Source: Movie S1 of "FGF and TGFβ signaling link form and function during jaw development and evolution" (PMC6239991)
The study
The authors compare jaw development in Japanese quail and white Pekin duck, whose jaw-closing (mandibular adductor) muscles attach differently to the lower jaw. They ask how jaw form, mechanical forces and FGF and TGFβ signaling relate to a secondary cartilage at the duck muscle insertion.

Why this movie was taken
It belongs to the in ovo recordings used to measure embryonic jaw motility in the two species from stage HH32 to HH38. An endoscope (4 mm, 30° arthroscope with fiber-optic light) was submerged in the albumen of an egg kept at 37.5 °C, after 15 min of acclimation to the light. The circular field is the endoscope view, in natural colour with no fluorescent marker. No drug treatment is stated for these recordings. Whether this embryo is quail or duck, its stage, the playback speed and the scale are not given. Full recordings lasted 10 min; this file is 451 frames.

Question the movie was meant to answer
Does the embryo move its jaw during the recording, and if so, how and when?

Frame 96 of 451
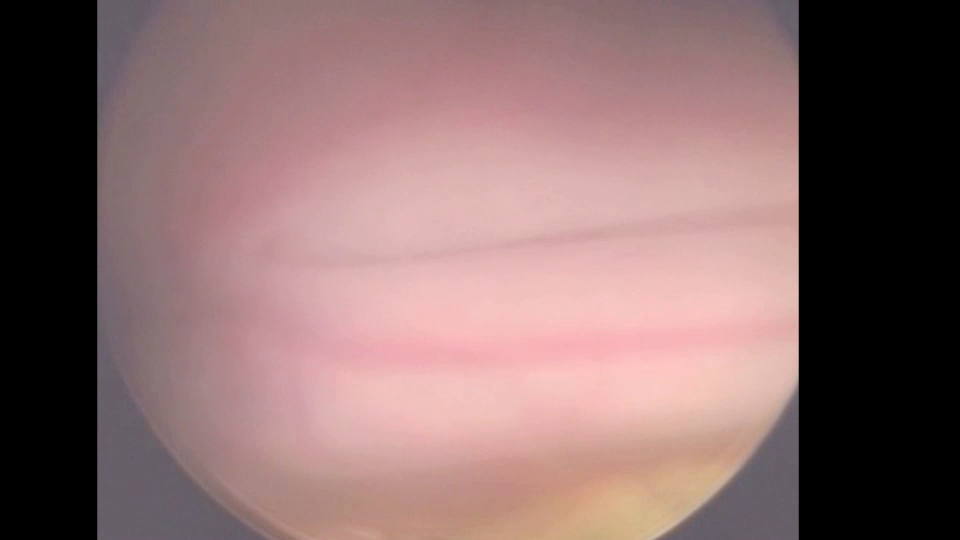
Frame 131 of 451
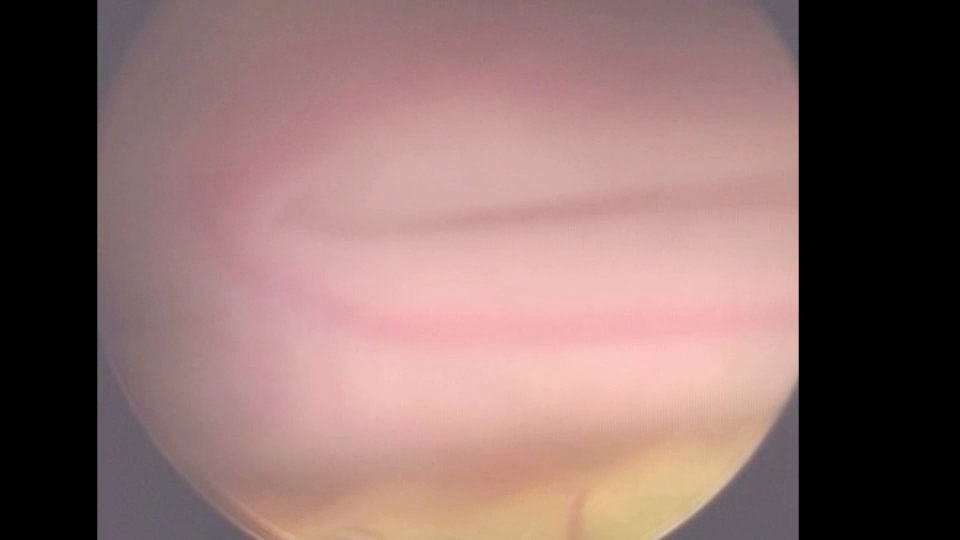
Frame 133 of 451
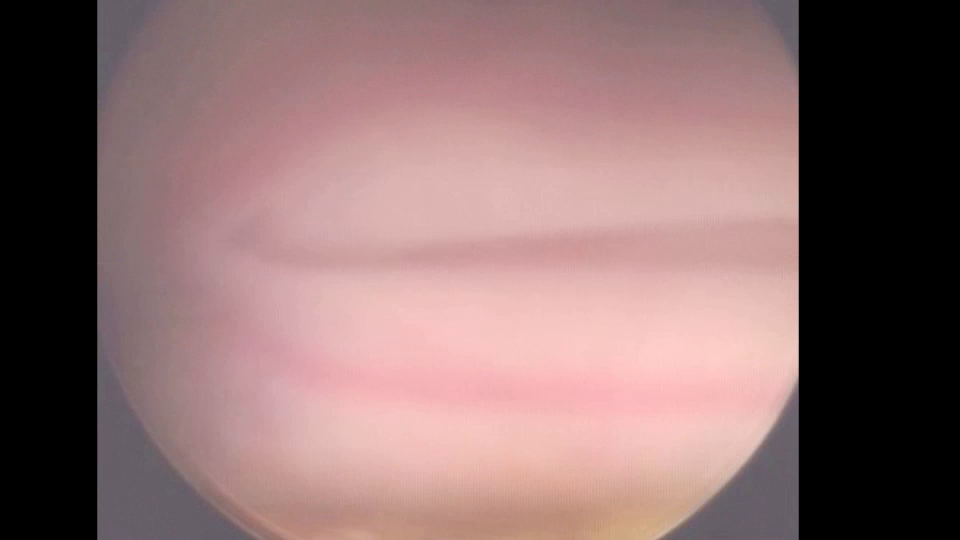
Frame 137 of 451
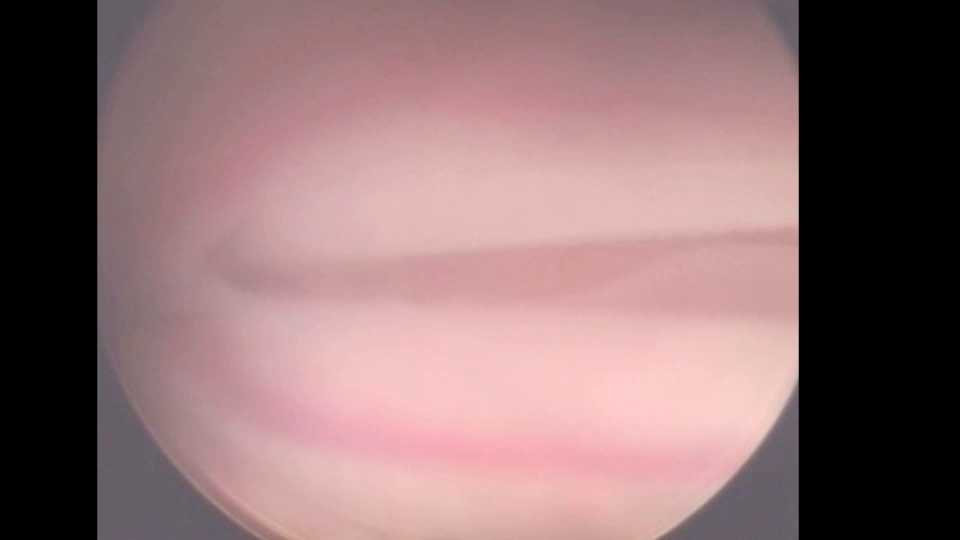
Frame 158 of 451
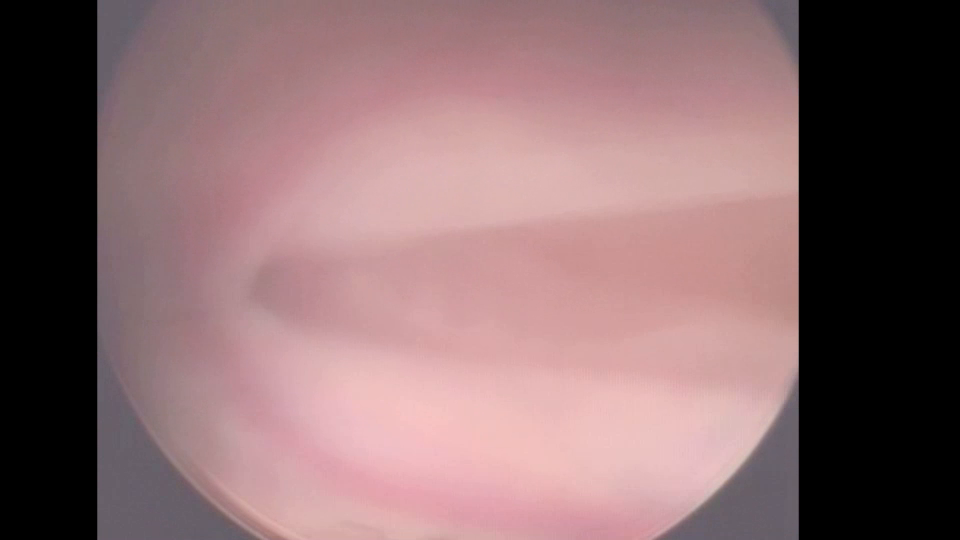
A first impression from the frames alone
Jaw opening tends to begin as the head descends from a raised posture; closing tends to accompany head rise. Seen: both clear gapes start as a raised head begins to sink (129-137 and 348-373), and the slight reopening at 265-277 also falls in a descent. Several narrowings of the cleft fall in rises (91-103, 232-245, 283-296, 309-336, 438-451). The notes mention jaw and head moving together but not this consistent direction. The rule has a clear exception: the wide gape is held while the head rises (about 181-219). Inference: one motor episode may recruit depressors with neck flexors and adductors with extensors, or head posture may passively load the jaw through the throat skin, tongue skeleton or membranes. Main alternative: roll or approach to the endoscope broadens the lower flank in descents and narrows it in rises, which would create part of the correlation. The exception argues that roll alone cannot explain it.

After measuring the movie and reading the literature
Jaw opening only loosely tied to head dips
In two short films of bird embryos in the egg, all three jaw openings from a shut beak began while the head was moving down, but most head dips happened without opening and most of the main closing happened with the head nearly still, so the proposed rule linking jaw and posture does not hold.

The embryo opens its beak widely once and slightly a second time while its head drifts up and down. The first reader proposed that opening tends to begin as a raised head sinks and closing tends to accompany its rise. No muscle recording, second view or longer film is available, so any cause is untested.

I tracked both edges of the mouth cleft and the mouth corner through frame 425, with a separate flow estimate of head motion. The opening half is partly right. Both S1 openings from a shut beak begin in descents: at 129-137 the corner drops 73 px, at 356-373 it drops 64 px. The companion movie's one clear opening also does, although that head had already been sinking with the beak shut.

The reverse fails: 5 of 7 tracked descents from a shut beak bring no opening, including the largest, 265-281, where the supposed reopening stays within closed-beak variation. Counting re-openings too, 2 of 5 gape increases start in a descent, which chance allows (p=0.37-0.44). Of five listed narrowings, two are flat, one small and one untrackable; the fifth is real, but the head is nearly still while the lower jaw closes. Only closing at 255-265 joins a rise.

Upper-jaw motion is unrelated to change in gape (r=0.11) or jaw angle (r=0.05), and flow is unrelated to gape (r=0.06). The lower edge gives r=0.60 by construction.

Some measurements favour the claim. The mouth corner correlates with gape and angle (r=0.30-0.35, p=0.013-0.033), though its track partly includes the lower jaw. Drops at the two S1 onsets are large (p=0.007 corner, 0.046 upper edge), and opening is enriched in descents. These tests use the very events that suggested the idea.

Passive loading by posture is unlikely, since gape is similar at low and raised heads. Camera roll cannot expose mouth lining and tongue, though it alters apparent jaw depth. In the companion movie the head rises and falls with gape held and later sinks twice with the beak shut.

The paper reports only percent time active, with open and closed stills. The nearest work is in mouse fetuses, where mouth opening accompanies backward head extension; chick beak and eye-corner movement have also been tracked. What remains is an onset coincidence in three events from two embryos. Longer recordings with a fixed skull landmark could test it.

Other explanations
(1) Co-recruitment of jaw depressors and neck muscles at opening onset: about 0.2. For: 3 of 3 from-shut onsets; large drops at the S1 onsets; opening enriched in descents. Against: 5 of 7 descents silent; re-openings at 149 and 411 during upper-edge rises; flow estimate fell only 14 px at 129-137; no EMG. Needed test (EMG or longer recordings): not run.
(2) Passive loading by posture through throat skin, hyoid or membranes: about 0.03. Predicts gape scaling with head height; gape is 222-231 px both low (181) and raised (219), and 17 and 31 px at deep head positions (82, 281). In 358-425 alone angle and corner height correlate (r=0.66), in 133-262 they do not (r=0.03).
(3) Roll or approach to the endoscope: about 0.02 for the two openings (mouth lining and tongue become visible); larger for small cleft changes. Apparent lower-flank depth correlates with head height at r=0.85 outside the wide gape, so it is not a safe scale for normalising gape.
The remaining 0.05 covers tracking error or unrecognised motion of the view.

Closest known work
Nearest: PMC6679383 (opened in passages). In E14.5 mouse fetuses each spontaneous backward head extension in controls came with mandible opening and tongue withdrawal; Rdh10 mutants extended the head with jaw shut. Same: fetal jaw opening simultaneous with head movement. Differs: mammal, extension, one-to-one; here bird, downward image motion, 2 of 7 descents.
PMC10525827 (opened in passages): chicken embryos ED9-18, beak and medial eye corner tracked; both increased after pinch. No directional beak-head relation in passages read.
PMC9490420 (opened in passages): cites beak clapping from d9, highest d14-19; no head coupling.
PMC6940888 (opened in passages): feeding broiler chicks, gape vs head displacement 0.635 in the first mandibulation; post-hatch.
PMC11434439 (opened at one passage): human jaw opening with neck extension. PMC6795680: not opened, abstract only.
Left as new: only an unproven bird onset coincidence in three events.

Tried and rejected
An unguided joint edge tracker jumped to the pink vessel line and yolk border; discarded except at x=450 in frames 133-262 and 358-425, where the overlay was sound, used for jaw angle. Mouth corner alone was not trusted as head reference; upper edge and flow were added. Note that upper edge is biased toward the opposite sign from lower edge, since upper-jaw lifting also opens the gape; flow is the separate reference, but it underestimates displacement because illumination is fixed. Normalising gape by lower-flank depth rejected (r=0.85 with head height). Splices and duplicates rejected. S2 head motion is patch registration, not independently validated.

